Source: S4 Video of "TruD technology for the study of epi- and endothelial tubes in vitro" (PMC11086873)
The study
The author uses 3D-printed chips to cast tubes of epithelial or endothelial cells in collagen I gel. A needle leaves a pore in the gel, cells are injected into it, and the chip is cultured for about 5 days.

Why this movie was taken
It belongs to a perfusion test. A chip holding a tube of EGFP-expressing MDCK (dog kidney epithelial) cells was joined to an open reservoir, so that hydrostatic pressure could act on the tube. Boluses of about 250 µl PBS+ with 5% (v/v) red fluorescent microspheres (probably the 1-5 µm beads listed in the methods) were pipetted into the reservoir during live imaging, repeatedly at five-minute intervals. This file is labelled t = 15 min; a companion video is labelled t = 0. Single panel, epifluorescence, 10x objective, monochrome camera: bright signal is expected to be the microspheres, and the cells' EGFP is not shown as a separate colour. No clock or scale bar is visible in the supplied frames; the frame interval is not stated.

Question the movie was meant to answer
How do the microspheres behave in the tube after solution is added to the reservoir, and what is the state of the tube at this time?

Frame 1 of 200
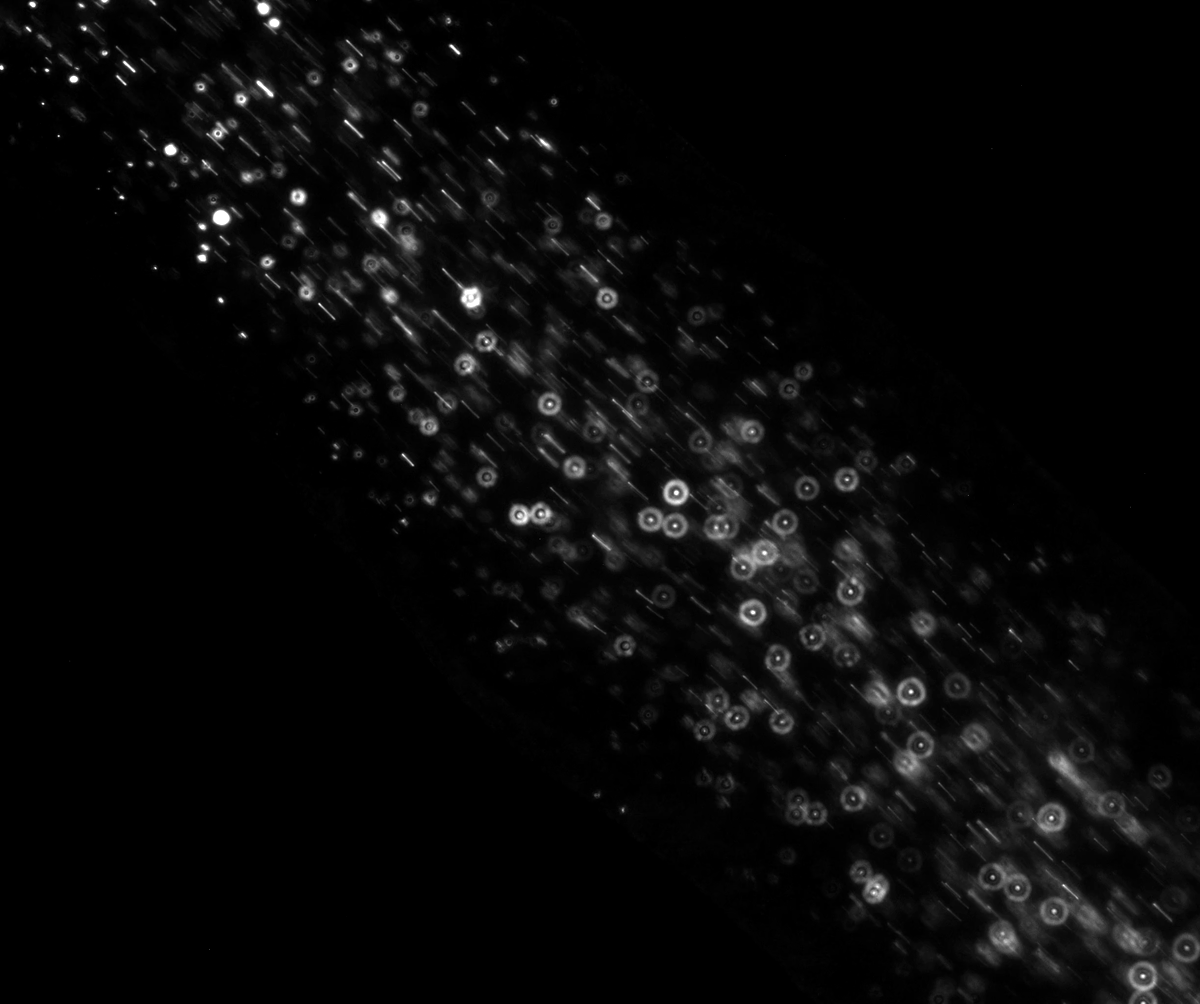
The system is an engineered epithelial tube: MDCK kidney cells lining a channel in collagen I gel. In such linings MDCK cells typically anchor basally to collagen, turn their apical surface to the lumen and seal their neighbours with tight junctions, making a barrier that can hold fluid and pressure. The cells themselves are essentially unseen here, so polarity and junctions are inferred. The experiment tests whether the lumen is open from end to end and whether the wall keeps micrometre-sized beads inside when a reservoir bolus raises the hydrostatic pressure.

At this moment the lumen is already carrying flow. Many microspheres smear into streaks parallel to the tube axis, meaning they travel a measurable distance within one exposure; one frame cannot give their direction. Among them, other beads stay as sharp dots or intact rings, the rings being beads out of focus. These are nearly stationary, probably settled on or stuck to the epithelium after earlier boluses. Rings widen along the tube, suggesting that the surface holding them slopes away from the focal plane.

Beads fill a broad band, with almost none in the surrounding gel, so the tube appears patent and shows no gross leak of beads. This does not test tightness to water or small solutes.

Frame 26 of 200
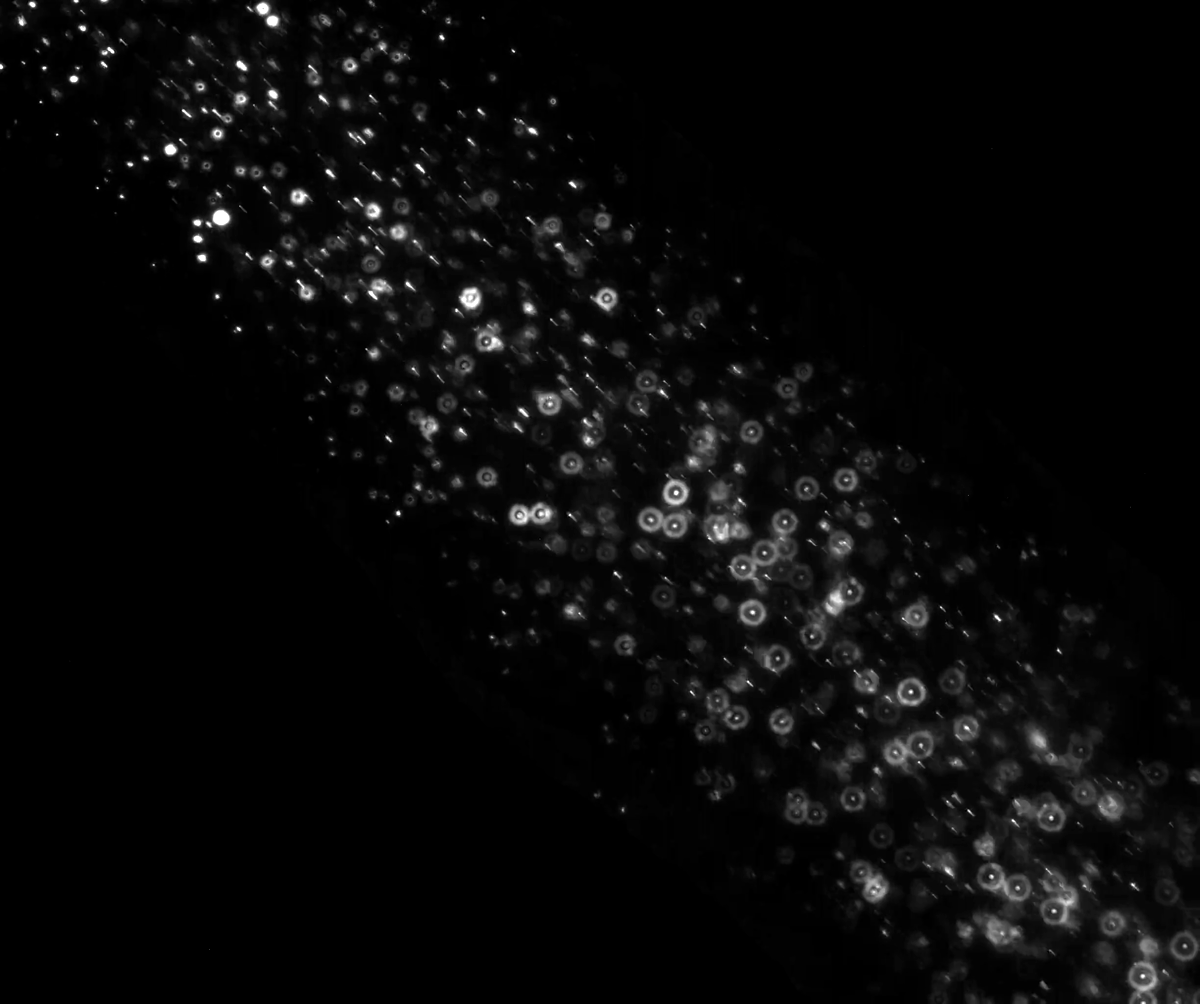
Fluid in the epithelial lumen is sloshing to and fro rather than draining. Beads advance, pause and run back along the same path, roughly one ring width each way, repeating about every three frames; many come back to almost the same places within a few frames. Smears are therefore long in mid-stroke and short near the turning points, so their length alone says little about net flow. The driving pressure is probably oscillating around a small mean, perhaps from reservoir sloshing or vibration of the chip; the source is not in view.

A slow forward drift rides on this. Core beads compared at the same phase move toward the end where beads are in sharpest focus by about one ring width in 15 frames. Many beads near the lining creep the same way, each by a different amount, which argues against stage drift.

So the earlier "stationary" group was really two: creeping beads, and about a third that hold their position and are probably attached to the lining. Those fixed beads show no wall movement during the sloshing. Beads remain within the tube, so the lining still shows no gross leak.

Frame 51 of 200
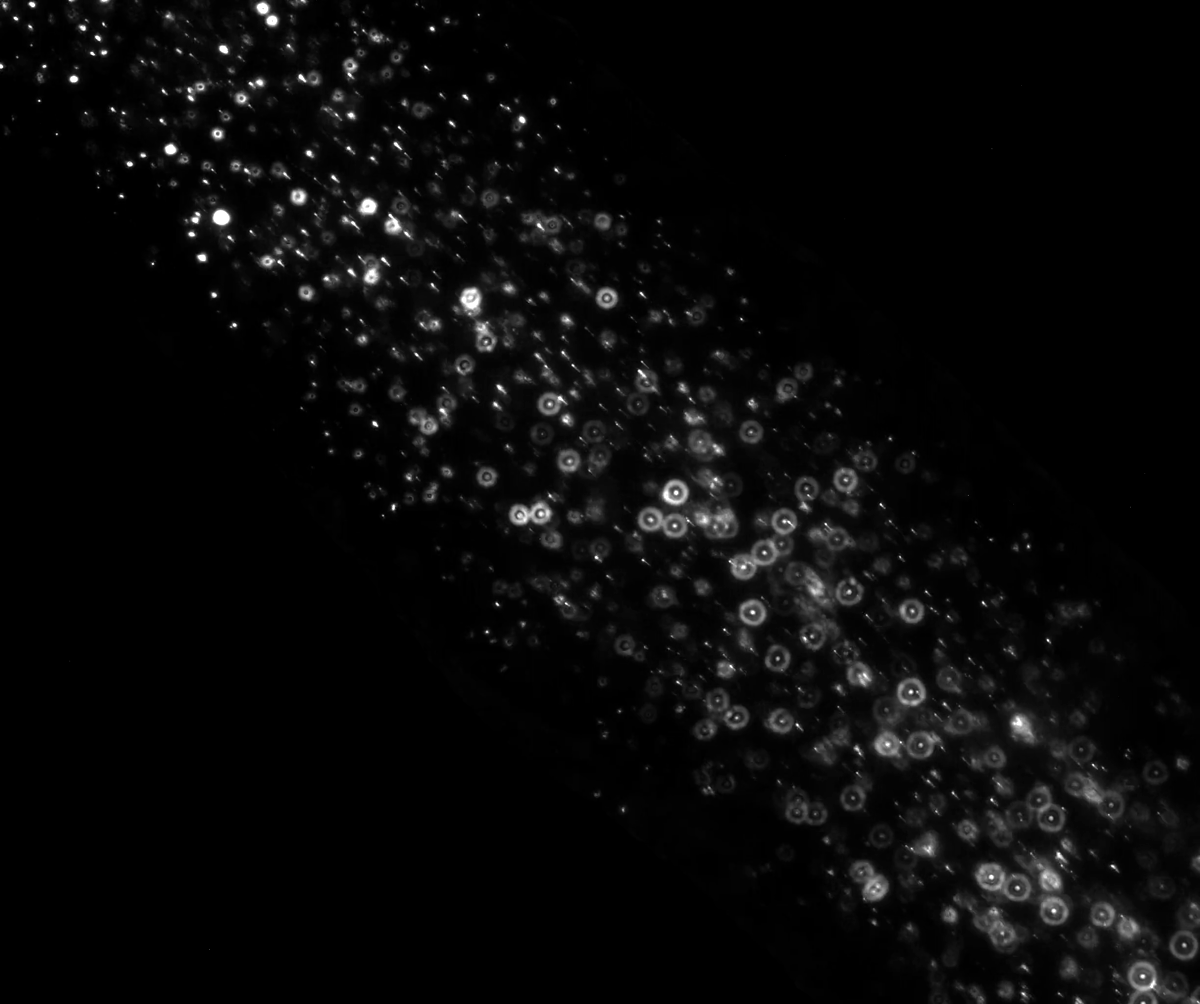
The epithelial lumen keeps sloshing at the same rhythm, about one cycle every three frames, but the strokes weaken. Beads still advance and then run back, and by the end of the interval each stroke covers roughly half the distance it did at first. The changes from dashes to near-points are the phases of this cycle, not separate surges. A regular, shrinking oscillation fits reservoir sloshing or vibration that is dying away better than repeated pipetting; elastic gel and tubing could add to it, and the source remains unseen.

Forward drift continues underneath. Core beads compared at matching phases gain a little under one ring width in 15 frames toward the sharp-focus end, and slow beads near the lining creep that way too, with none drifting steadily backward. A small mean pressure difference therefore persists while the oscillation fades.

Neighbouring rings stay put through every stroke, consistent with attachment to the epithelium or to material on it. Their fixed positions reveal no wall movement. Beads remain confined to the lumen, with no visible spread into the collagen.

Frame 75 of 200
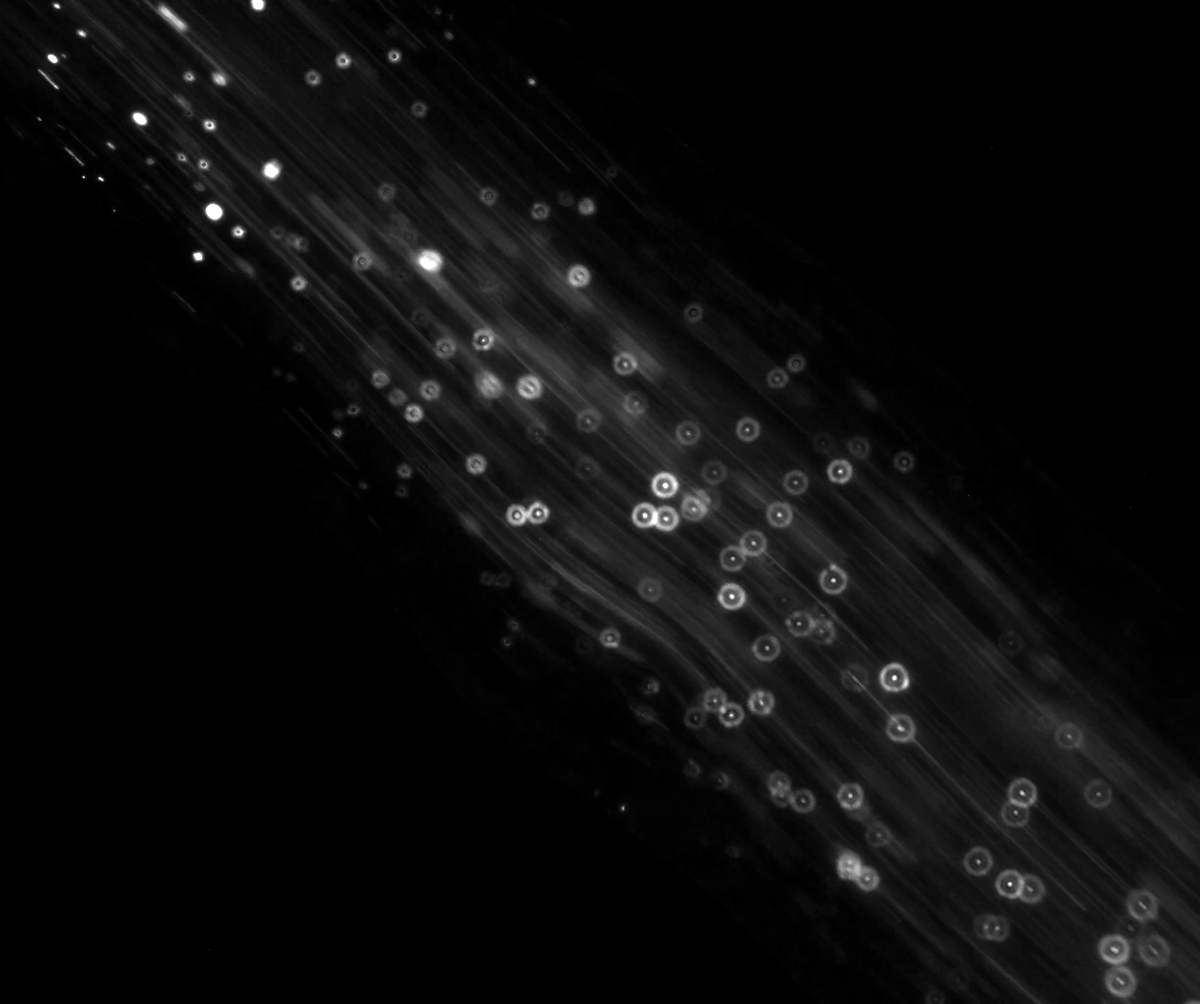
The epithelial lumen switches from sloshing to strong one-way flow. The small oscillation is broken by a single forward kick and a near-stop; the beads then run backward for about four frames, by roughly three ring widths, undoing the kick. Only after that do smears grow into long streaks toward the sharp-focus end. A pressure disturbance at the reservoir would explain kick, recoil and surge.

The lumen also fills with beads: total bead signal rises by about a third from just after flow takes off, while fixed beads do not brighten to match. Fresh bead suspension is therefore arriving, which fits a new bolus, although its addition is not seen.

Streaks are shorter at the tube margins, as expected where fluid drags on the lining, and along one side they curve with an uneven wall.

Some rings I called attached now travel, each by a different amount, which fits rolling or peeling under higher shear. Several that hold also edge downstream together by about a tenth to a sixth of a ring, so the lining, gel or chip may have yielded slightly. Beads stay within the tube, so no gross leak appears.

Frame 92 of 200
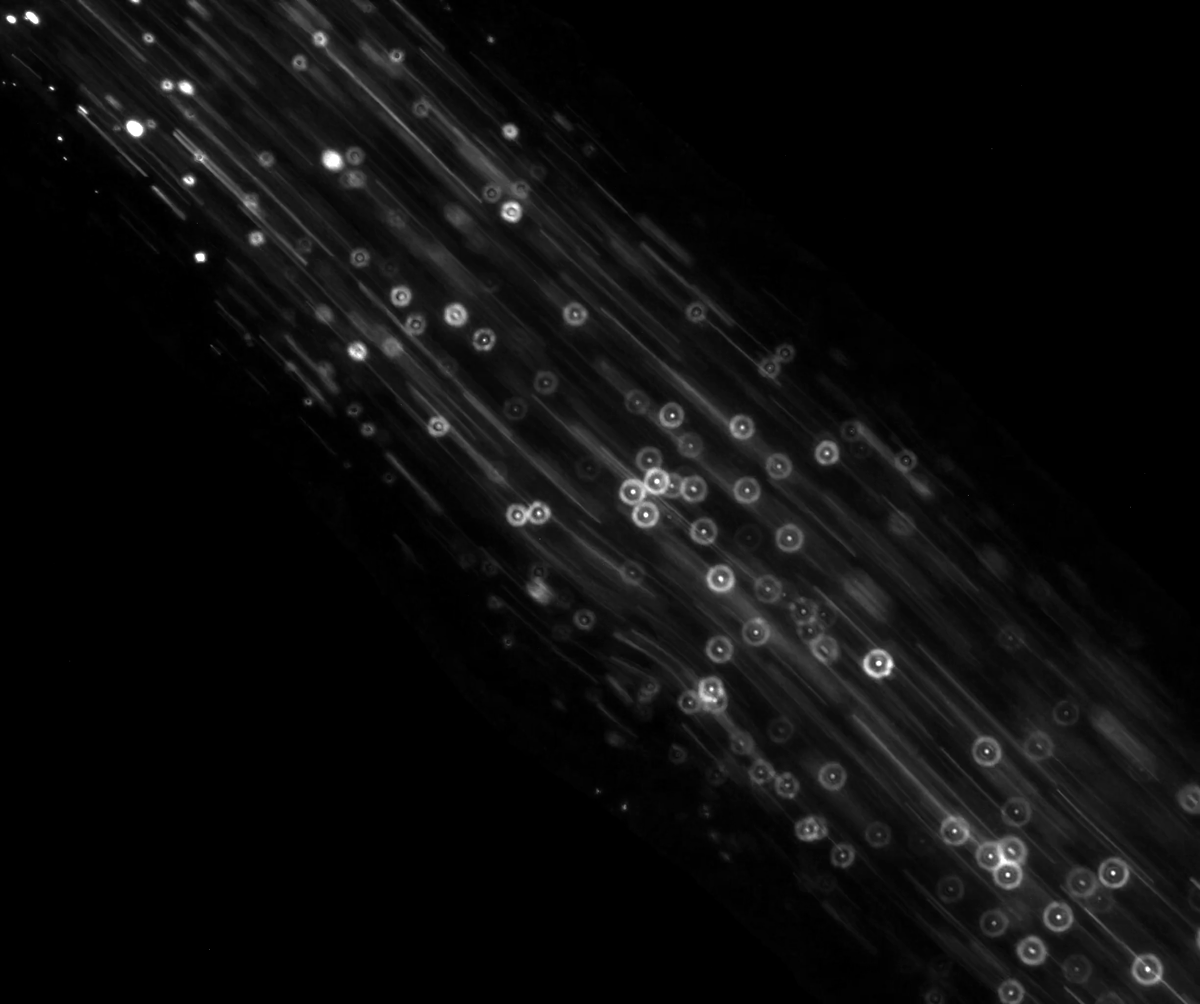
The flow through the epithelial lumen stays vigorous but is interrupted twice. Partway through, the long streaks collapse for a single frame almost to points with faint tails, lengthen again at once, and soon shorten a second time with one bright end, as if beads paused and sped up (or the reverse) within one exposure. They are long again by now, so the driving pressure dipped briefly rather than fading.

The slow beads add useful evidence: a blurred body by the uneven wall and beads near the lining keep moving toward the sharp-focus end right through both dips. Fluid near the lining therefore keeps its net direction while its speed varies, though a brief reversal in the core during a dip remains possible.

Adhesion is uneven. A touching pair and a few single beads hold despite the shear, while one bead slid past a fixed neighbour and others gathered beside it. Probably this is a sticky or rough patch of epithelium, or simply bead-to-bead contact. Streaks still bend around the uneven side wall, and no beads visibly spread into the collagen.

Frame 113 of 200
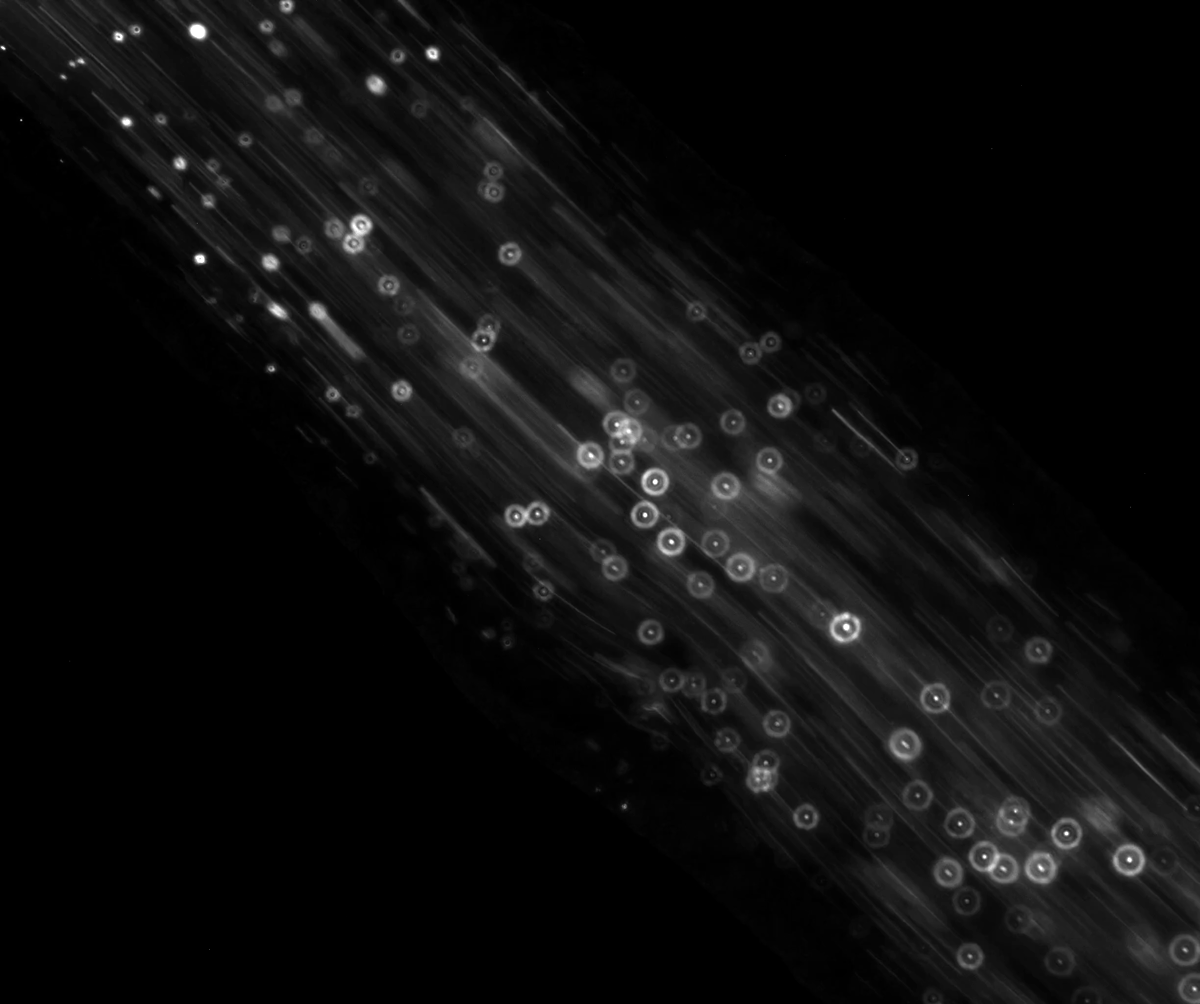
The epithelial lumen carries brisk flow through this interval, with no pause: bead streaks stay long and the slower beads all keep drifting toward the sharp-focus end. The reservoir pressure is probably holding for now.

One bright bead moved hardly at all at first, then travelled at a quicker, steadier pace, as if rolling free of the lining under shear. Its ring tightened to a compact spot as it went, supporting the idea that the surface it follows slopes through the focal plane. Another bead caught up with a slower neighbour and now travels beside it, so the beads move individually.

The fixed pair and several single beads still hold. Some beads near one of them have slid past, so the gathering I noted was at least partly transient, which weakens the case for a broadly sticky patch.

The wall is not perfectly still. Beads lodged near its edge and the tube's faint outline, visible once brightened, have crept slightly inward since flow took off, by a small fraction of a ring. A lower pressure inside the lumen or relaxing gel could do this. No beads visibly spread into the collagen.

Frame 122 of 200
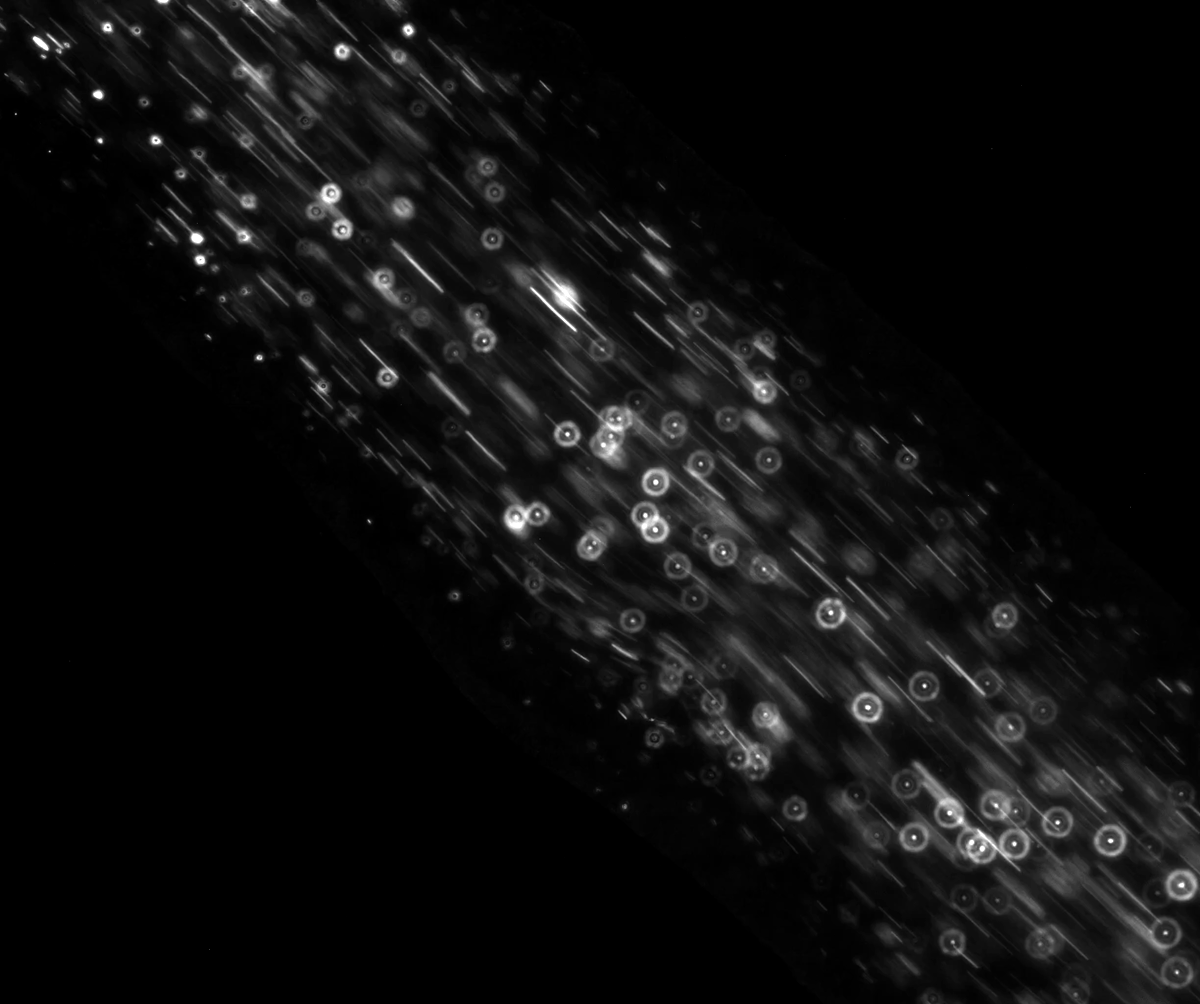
Flow through the epithelial lumen is weakening again, in steps, so the steady pressure I proposed last time was short-lived. Bead streaks shorten, rebound briefly, then break into short dashes. Beads near the lining follow the same course: one that was moving quickly slows, speeds up at the rebound, then barely creeps. Fixed beads keep similar brightness, which argues against a shorter exposure as the cause.

During the first lull, many streaks end in a bright dot on the side toward the sharp-focus end. With the slow beads still drifting that way, the core beads probably travelled the same way and nearly stopped before the exposure ended; a start in reverse would look alike.

One mobile touching pair separates as its leading bead pulls ahead, so that contact was weak. Another bead drifts up against a fixed one. The long-standing fixed pair holds, the wall shows no lateral shift, and no beads visibly enter the collagen.

